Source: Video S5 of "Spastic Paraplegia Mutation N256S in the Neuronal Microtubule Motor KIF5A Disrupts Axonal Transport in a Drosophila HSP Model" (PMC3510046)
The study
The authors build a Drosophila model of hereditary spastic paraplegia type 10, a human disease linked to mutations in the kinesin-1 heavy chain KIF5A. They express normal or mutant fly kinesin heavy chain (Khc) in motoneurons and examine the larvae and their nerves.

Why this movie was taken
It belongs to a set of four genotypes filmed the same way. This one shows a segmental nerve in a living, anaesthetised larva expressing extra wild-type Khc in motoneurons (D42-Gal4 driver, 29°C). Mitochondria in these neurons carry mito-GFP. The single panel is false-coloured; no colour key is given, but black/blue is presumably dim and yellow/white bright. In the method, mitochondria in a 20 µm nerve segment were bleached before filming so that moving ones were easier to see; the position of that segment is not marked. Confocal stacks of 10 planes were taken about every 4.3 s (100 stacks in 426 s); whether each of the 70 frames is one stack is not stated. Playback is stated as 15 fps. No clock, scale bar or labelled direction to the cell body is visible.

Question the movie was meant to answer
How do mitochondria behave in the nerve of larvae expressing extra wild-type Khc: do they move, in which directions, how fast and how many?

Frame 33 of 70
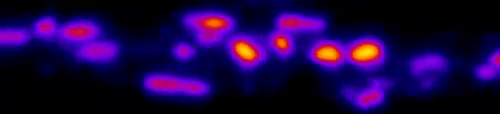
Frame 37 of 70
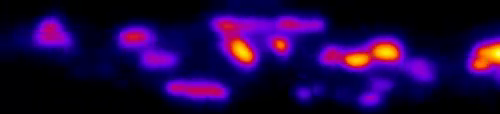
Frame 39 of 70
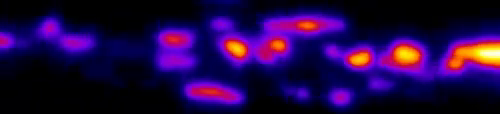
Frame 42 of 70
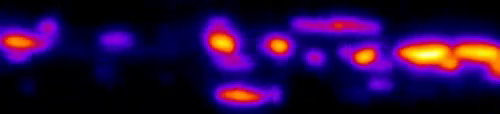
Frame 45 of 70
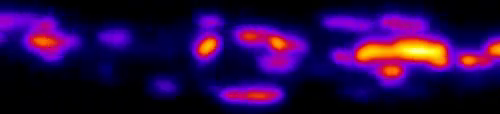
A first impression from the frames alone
Stalled mitochondria restart when a follower reaches them, and one pair then travels in tandem. Seen: an elongated upper-edge mitochondrion sits almost still in frames 32-37. Another elongated one catches up, abuts it in 36-37 and overlaps its rear by 38. The joined signal then moves right in frames 38-42 at nearly constant total length, with a bright overlap zone keeping its place, and separates into two by 44. A second case may follow: the leader slows around 45-48, the follower closes and overlaps it, and a leader jumps ahead at 53. Inference: contact might release a tether, add pulling motors or couple the organelles into a short convoy. The notes treat these only as overlap. Chance restarts, or the follower sliding past and taking the lead, remain possible.

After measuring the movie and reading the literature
Stalled mitochondrion restarts as a follower arrives, cause unproven
In a fly larval nerve one stalled mitochondrion starts moving just as another reaches it from behind and the two travel close together for five frames, but counting stalls in four movies gives no clear sign that such contact makes restarts more likely.

First, what could not be tested: these are z-projected nerves with many axons, so whether the two mitochondria share an axon, and whether contact causes anything, is untested.

What is seen is one clear event. In the Khcwt nerve, a mitochondrion in the upper lane stalls in frames 31-37 while a second comes up from the left. The gap closes in frames 36-37, and from frame 38 both move right. For five frames their centres stay 35-41 px apart, then 53-55. A looser second approach in the same pair ends at frame 53. Sliding past is unlikely in the first event: the leader's brighter rear end is still on the leading organelle afterwards, kept order fits 3.3-9.3 times better than swapped order in frames 40-47, and the stall site empties. The fit is less decisive after the second approach (1.3-2.0 times).

The proposed cause is not supported. In the main movie 18 of 21 restarts that vacated their site had no arrival behind them in the last two frames. Across four movies 6 of 38 did, against 6.9 expected from timing; arrivals from the front gave 9 against 8.4. A spot in the same lane was passed once, cleanly, by the same follower and stayed; it later left with no upper-lane neighbour within about 70 px.

Several measurements point the other way. An earlier census gave 30% against 12% (p=0.0004), driven by the control movie. Of 24 variants, two without the emptied-site rule reached p=0.018-0.027, and that rule could discard genuine restarts. One pair in the control also touches and moves on together. With six contact restarts, a modest effect remains possible; that control pair also means nothing here is specific to extra Khc.

Figure 5BI, top, of the source paper appears to plot this lane, unmarked; Figures 5 and 6 and Text S1 report or describe velocity, flux and kymographs, not meetings. The nearest opened paper, PMC4705540, describes fusion between moving and stationary mitochondria in the same nerves; PMC6579510 reports resumption after pauses and more pausing near stationary mitochondria. What is left as new is a single good example, best read as coincidence within stop-and-go transport. Single-axon labelling with photoconversion of one partner would decide.

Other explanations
1) Contact releases or pushes the stalled organelle (about 14%). For: restart within 1-2 frames of contact, five frames at near-constant gap, a second approach in the same pair, one similar control pair, and the unfiltered excesses. Against: no excess once the stall site must empty, and the spot not released by the same follower.
2) A shared local cause in the axon (track, ATP, calcium) stops and frees both (about 8%). For: nearby stops. Against whole-nerve motion only: leader and lower-edge steps uncorrelated at lag 0 (Spearman -0.05), though lags of 1-2 frames gave 0.33-0.38 (n about 22, not tested). Local causes untested.
3) Follower slid past, or two axons overlap in projection (about 6%). Against sliding past: order and emptied site. Two axons: same y within about 1-2 px fits one lane but cannot exclude neighbours.
4) Transient fusion (about 2%). Known in these nerves (PMC4705540); brightness pattern kept, so lasting merger is unlikely; brief content exchange untested.
5) Drift: stationary spot stays at 214-225 px in f36-56, so unlikely.

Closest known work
Nearest: PMC4705540 (opened). Same: mito-GFP in Drosophila segmental nerves, meetings between mitochondria (35 fusion/fission events: 27 stationary-moving, 8 moving-moving; recovery coincided with passing mitochondria). Different: in the passages read it does not ask whether the stationary one restarts.
PMC6579510 (opened): zebrafish; mitochondria mostly continue in the same direction after a pause, and pause more near a stationary one. Different: effect on the mover.
PMC8216566 (opened): model with a fixed restart rate.
PMC13131547 (opened): model of steric jams between opposing mitochondria.
PMC6823667, PMC10645962 (only openings seen): crowding and traffic jams.
Left as new: only an unmarked example of contact followed by restart and a five-frame tandem; no established effect.

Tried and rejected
Neighbour-blob census: contact 3/14 vs 25/167 in the main movie and 2/3 vs 17/204 in the control, but it missed event 1, so dropped. Fill-in census: found event 1; pooled 18/59 vs 79/663, p=0.0004, driven by the control (p=0.004), not the main movie (8/31 vs 47/196, p=0.82); it counts frames repeatedly and allows captured tracks. Counting each stall once and requiring an emptied site removed the excess. The 24-variant check shows the emptied-site rule matters: with it at half brightness p is 0.32-1.0; at 0.7, p is 0.05-0.53; without it, 0.018-0.31. My earlier statement that several passers failed to release the spot at 215 is narrowed to one clean passage.

